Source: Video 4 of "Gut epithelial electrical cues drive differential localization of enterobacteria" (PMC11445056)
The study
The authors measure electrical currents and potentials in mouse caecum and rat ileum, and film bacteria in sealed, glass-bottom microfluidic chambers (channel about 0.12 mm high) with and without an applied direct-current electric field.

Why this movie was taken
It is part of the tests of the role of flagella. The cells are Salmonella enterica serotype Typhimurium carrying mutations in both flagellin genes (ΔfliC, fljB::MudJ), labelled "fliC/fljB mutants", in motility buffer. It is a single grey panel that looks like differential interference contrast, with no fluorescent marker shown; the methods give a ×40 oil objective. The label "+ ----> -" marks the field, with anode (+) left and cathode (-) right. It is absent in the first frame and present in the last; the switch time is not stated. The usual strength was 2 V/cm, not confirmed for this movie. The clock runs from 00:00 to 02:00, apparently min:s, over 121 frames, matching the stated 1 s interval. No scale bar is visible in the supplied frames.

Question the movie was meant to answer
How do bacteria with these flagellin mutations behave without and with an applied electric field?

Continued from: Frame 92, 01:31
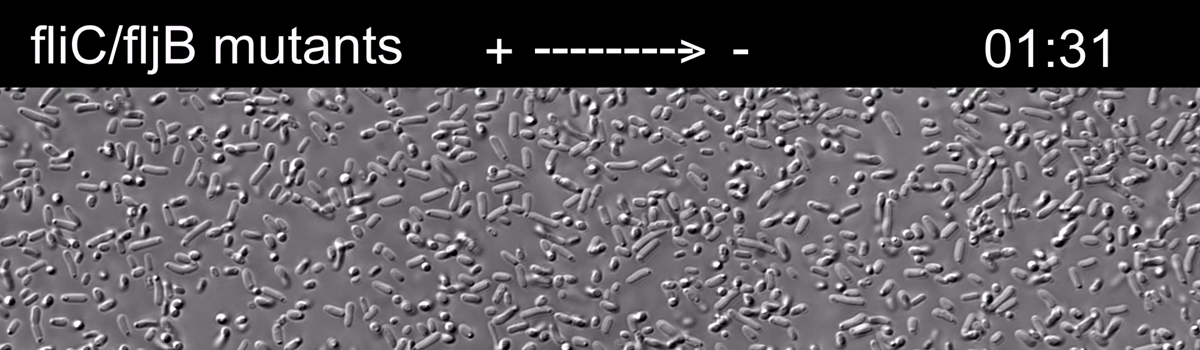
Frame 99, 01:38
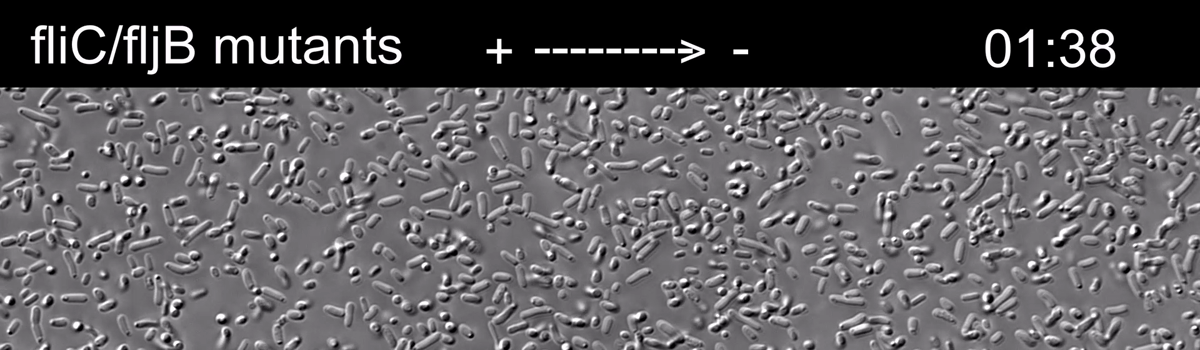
Thirty-seven seconds into the marked field, these flagellin mutants still show no swimming, shared drift or common alignment, and the attached rods keep their positions and angles.

The loose cells keep turning over in place. Beside the end of a long attached rod near the cathode side, a loose cell is compact at 01:33 to 01:34, blurs and edges up to about half a body length toward the cathode by 01:35 to 01:36, comes back into focus standing across the field at 01:37, and lies along it at 01:38. A turn of about 90° in 1 s, with almost no change of centre, fits a small rod rocked by thermal motion near glass. The cathode-ward step is the reverse of simple electrophoresis and is not followed by neighbours. Lying along the field in one frame is not evidence of alignment.

The blurred cell that overlapped an oval neighbour at 01:31 slips off it but stays within about a body length, and its net shift is mainly at right angles to the field. It gains no lasting distance toward the anode, so its small anode-ward step before 01:31 was probably chance. A nearby crosswise cell becomes shorter and angled by 01:37, still unsettled.

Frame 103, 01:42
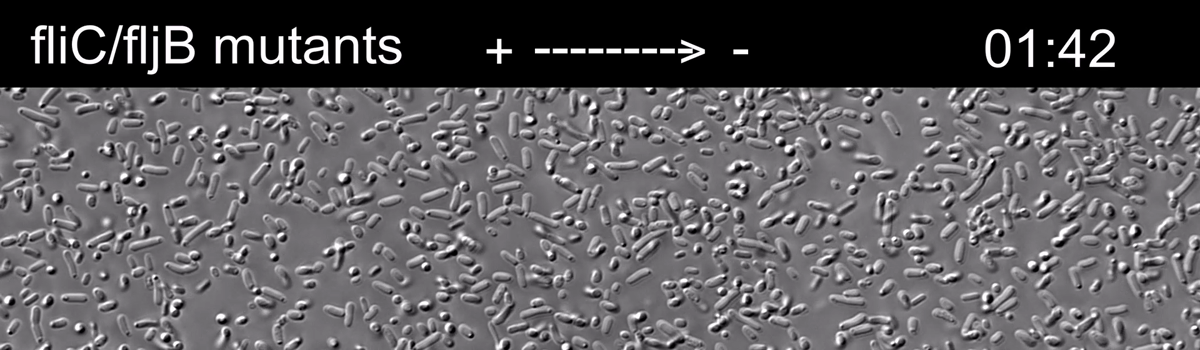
Forty-one seconds into the marked field, these flagellin mutants still do not swim, drift together or share an alignment, and the attached rods keep their positions and angles.

In the crowded cluster toward the cathode, one small loose cell alternates between two poses. It lies roughly along the field at 01:38, stands across it at 01:39, lies back by 01:40 to 01:41 and stands again at 01:42, with little net displacement. This is probably thermal rocking about a loose contact at one pole. A steady aligning torque should favour one pose, but none lasts here.

A short rod at the pole of a longer attached rod blurs at 01:39 and is gone from that spot by 01:40, so it probably rose out of focus. At 01:41 a blur overlies the longer rod on the anode side, but it may be a different cell. Beside a textured oval cell, another blurred cell shifts back and forth without net progress. Any field-driven transport therefore remains hidden beneath thermal motion.

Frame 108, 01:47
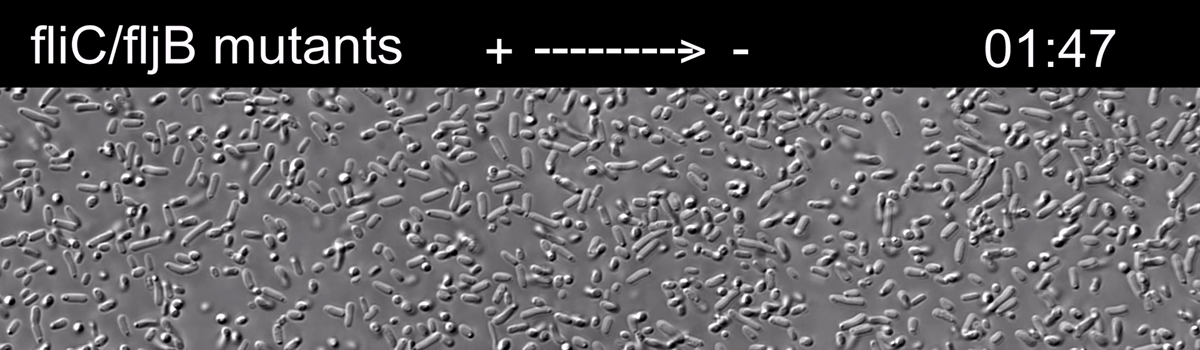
Forty-six seconds into the marked field, these flagellin mutants still do not swim, drift together or share an alignment, and the attached rods keep their positions and angles.

The clearest activity is at the textured oval cell in the crowded cluster toward the cathode. It is uneven at 01:42, a smooth, bright oval at 01:43, uneven again at 01:44, bright at 01:45, then more compact by 01:46 to 01:47. A cell body cannot remodel that fast, so I now doubt that the texture belongs to one cell; more likely a loose cell is rocking over an attached one. The pair's centre hardly shifts toward either electrode, so the visitor is either loosely bound or still outweighed by thermal motion.

Nearby, a blurred cell overlaps a rod at 01:43, and a slanted profile is visible at its far side by 01:45 to 01:46. If this is one cell, it moved mainly at right angles to the field, which gives no support for electrophoretic transport.

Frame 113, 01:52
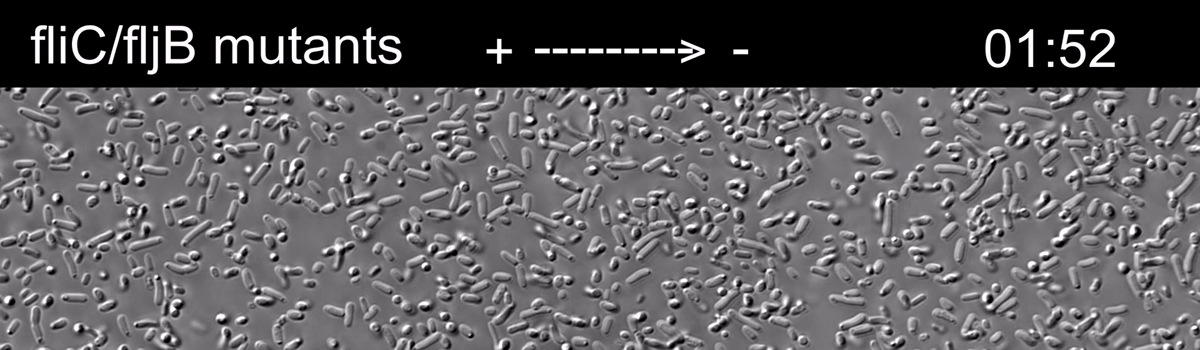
Fifty-one seconds into the marked field, these flagellin mutants still do not swim, drift together or share an alignment, and the attached rods keep their positions and angles.

The clearest change is again at the oval cell in the crowded cluster, where the loose visitor climbs from one flank to the other. It overlies the oval at 01:47 to 01:48, pokes out past the oval's cathode-facing end by 01:49, reaches as a slanted rod toward the next chain of cells at 01:51, and stands compactly against that flank at 01:52. Most of this displacement is at right angles to the field, and the final shortening is a change of tilt, so thermal motion near a neighbour explains it better than electrophoresis. That it stays beside one oval while changing flank suggests a weak contact, though confinement by the neighbouring cells could do the same.

Nearby, a small compact cell beside a slanted rod keeps changing pose without leaving, which again suggests a loose contact rather than field-driven transport.

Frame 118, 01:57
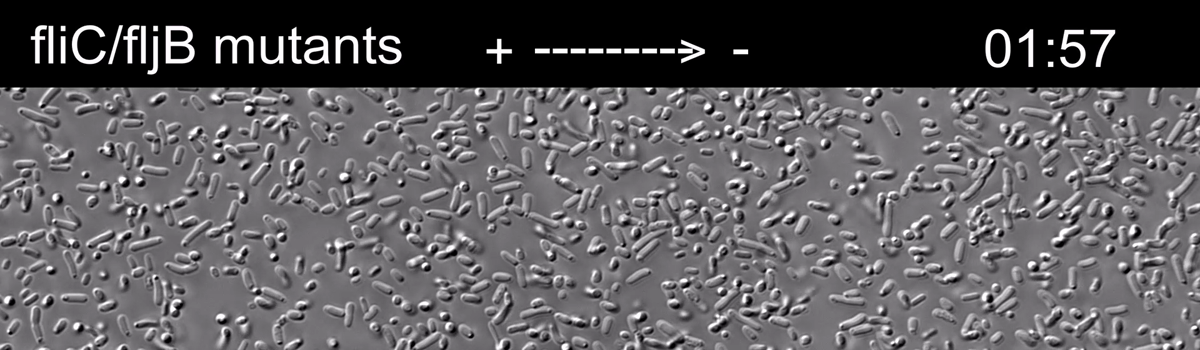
Fifty-six seconds into the marked field, these flagellin mutants still do not swim, drift together or share an alignment, and the attached rods keep their positions and angles.

In the crowded cluster toward the cathode, a loose cell passes around an attached oval. It sits compactly against one flank until 01:53, blurs beside the oval by 01:54 to 01:55, and appears as a blurred rod at the opposite flank by 01:56 to 01:57. This is probably one cell rising and wandering past its neighbour, mainly at right angles to the field, so electrophoresis does not explain it.

Nearby, another blurred cell shifts less than half a body length toward the cathode and sharpens by 01:57, the reverse of simple electrophoresis; thermal wandering is likelier than electro-osmosis because neighbours do not follow. The restless cell by the slanted rod tips along the field at 01:54 and stays so through 01:57, but one cell holding a pose among neighbours does not show alignment.

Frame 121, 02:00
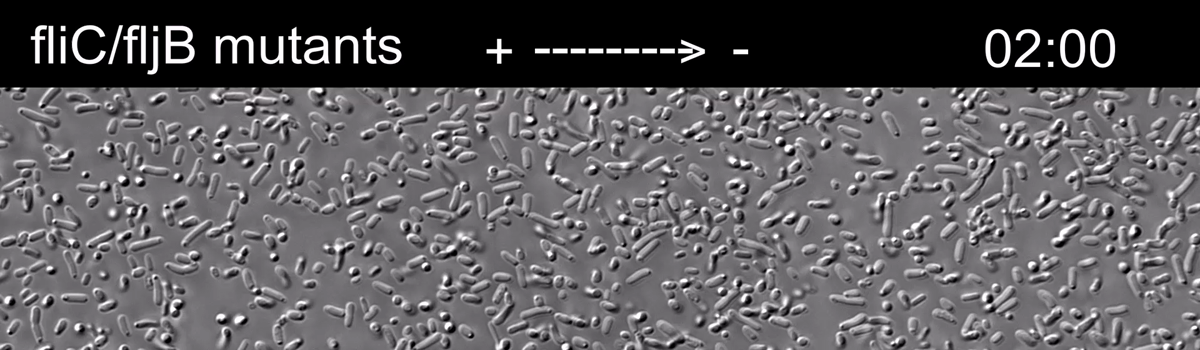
Fifty-nine seconds into the marked field, these flagellin mutants end the movie without swimming, drifting together or aligning, and the attached rods keep their positions and angles.

In the crowded cluster toward the cathode, a slanted loose rod swings flatter by 01:58 and holds that angle, while the compact cell beside it also changes pose; both stay put, probably rocking on loose contacts. A blurred cell at a long rod's end sharpens in place by 02:00. A faint cell near an attached rod stretches toward its pole at 01:58 and is probably the blur over that pole at 02:00, less than a body length toward the cathode, within thermal wandering.

The two minutes therefore look alike with and without the field. This fits directed movement needing flagellar filaments, since passive forces alone produce no visible transport here. But most cells are stuck, so adhesion could hide weak electrophoresis, and proving the flagellar requirement needs motile cells under the same field.

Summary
Salmonella normally swims by turning flagellin filaments with ion-driven motors. These cells lack both flagellins, so any motors they still build have almost nothing to push with. Adhesion, thermal motion and any field-driven passive forces are left to move them.

From 00:00 to 01:00, with no field marked, no cell swims. Most rods and clusters keep their position and angle, probably stuck to glass or neighbours. A minority rock, tip end-on or wander in and out of focus, mostly within about a body length, with no shared heading.

The field label appears at 01:01. Through 02:00 the attached rods neither slide nor realign; their average shift between the two minutes is less than a hundredth of a body length. Loose cells keep turning. One, followed from 01:02, edges just over a body length toward the cathode by 01:15, comes back, and by 01:31 has wandered up to a neighbouring oval cell, where a visitor keeps shifting flanks until 02:00. Such small steps go toward either electrode or across the field, so thermal motion still dominates. About 86% of the local arrangement at the end matches the start, and its slow turnover does not change at 01:01.

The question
The mutants do not swim with or without the field, and show no visible directed migration or common alignment during 59 s of marked field. The movie answers this descriptive question clearly for the population: the frames at 00:00 and 00:41 (no field) and at 01:10, 01:38 and 02:00 (field) show nearly the same arrangement. Out-of-focus cells between the attached ones have a mean step along the field indistinguishable from zero in both minutes, to within about 0.03 body length per second.

It only partly answers whether flagella are needed for the response. This movie contains no motile control, but in the study's companion movie of S. Typhimurium with no mutation marked, cells move mainly toward the cathode and reverse when the field is reversed, with no such bias when it is off. The contrast supports a need for motility, yet loss of motility and loss of direction-sensing would look alike here, and adhesion could hide weak passive drift. Field strength is unconfirmed.

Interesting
1. Most cells stay put for two minutes without flagellin filaments. Fimbriae, lipopolysaccharide or simple settling followed by sticking could hold them. I am confident they are immobile, but not of the cause. Fimbrial mutants, coated glass and gentle flow would test it.

2. Some loose cells repeatedly switch between two poses with little net displacement, as at 01:38 to 01:42, and at least one took the same crosswise pose before the field. They may be held at one pole. I am moderately sure of the rocking but unsure of a tether or any contribution from bare hooks. Faster imaging, killed cells and motor-deficient mutants would separate these.

3. Loose cells show no evident drift, though electrophoresis and electro-osmosis would normally be expected at 2 V/cm. In the companion Bacillus subtilis movie, by contrast, the population shifts slowly toward the cathode once the field is marked. Here the two effects may nearly cancel near the glass, or tethers, a weaker field or high ionic strength may hide them. I have low confidence in any one explanation. Tracking loose cells and neutral beads at several heights, with reversed polarity and measured zeta potential, would decide.

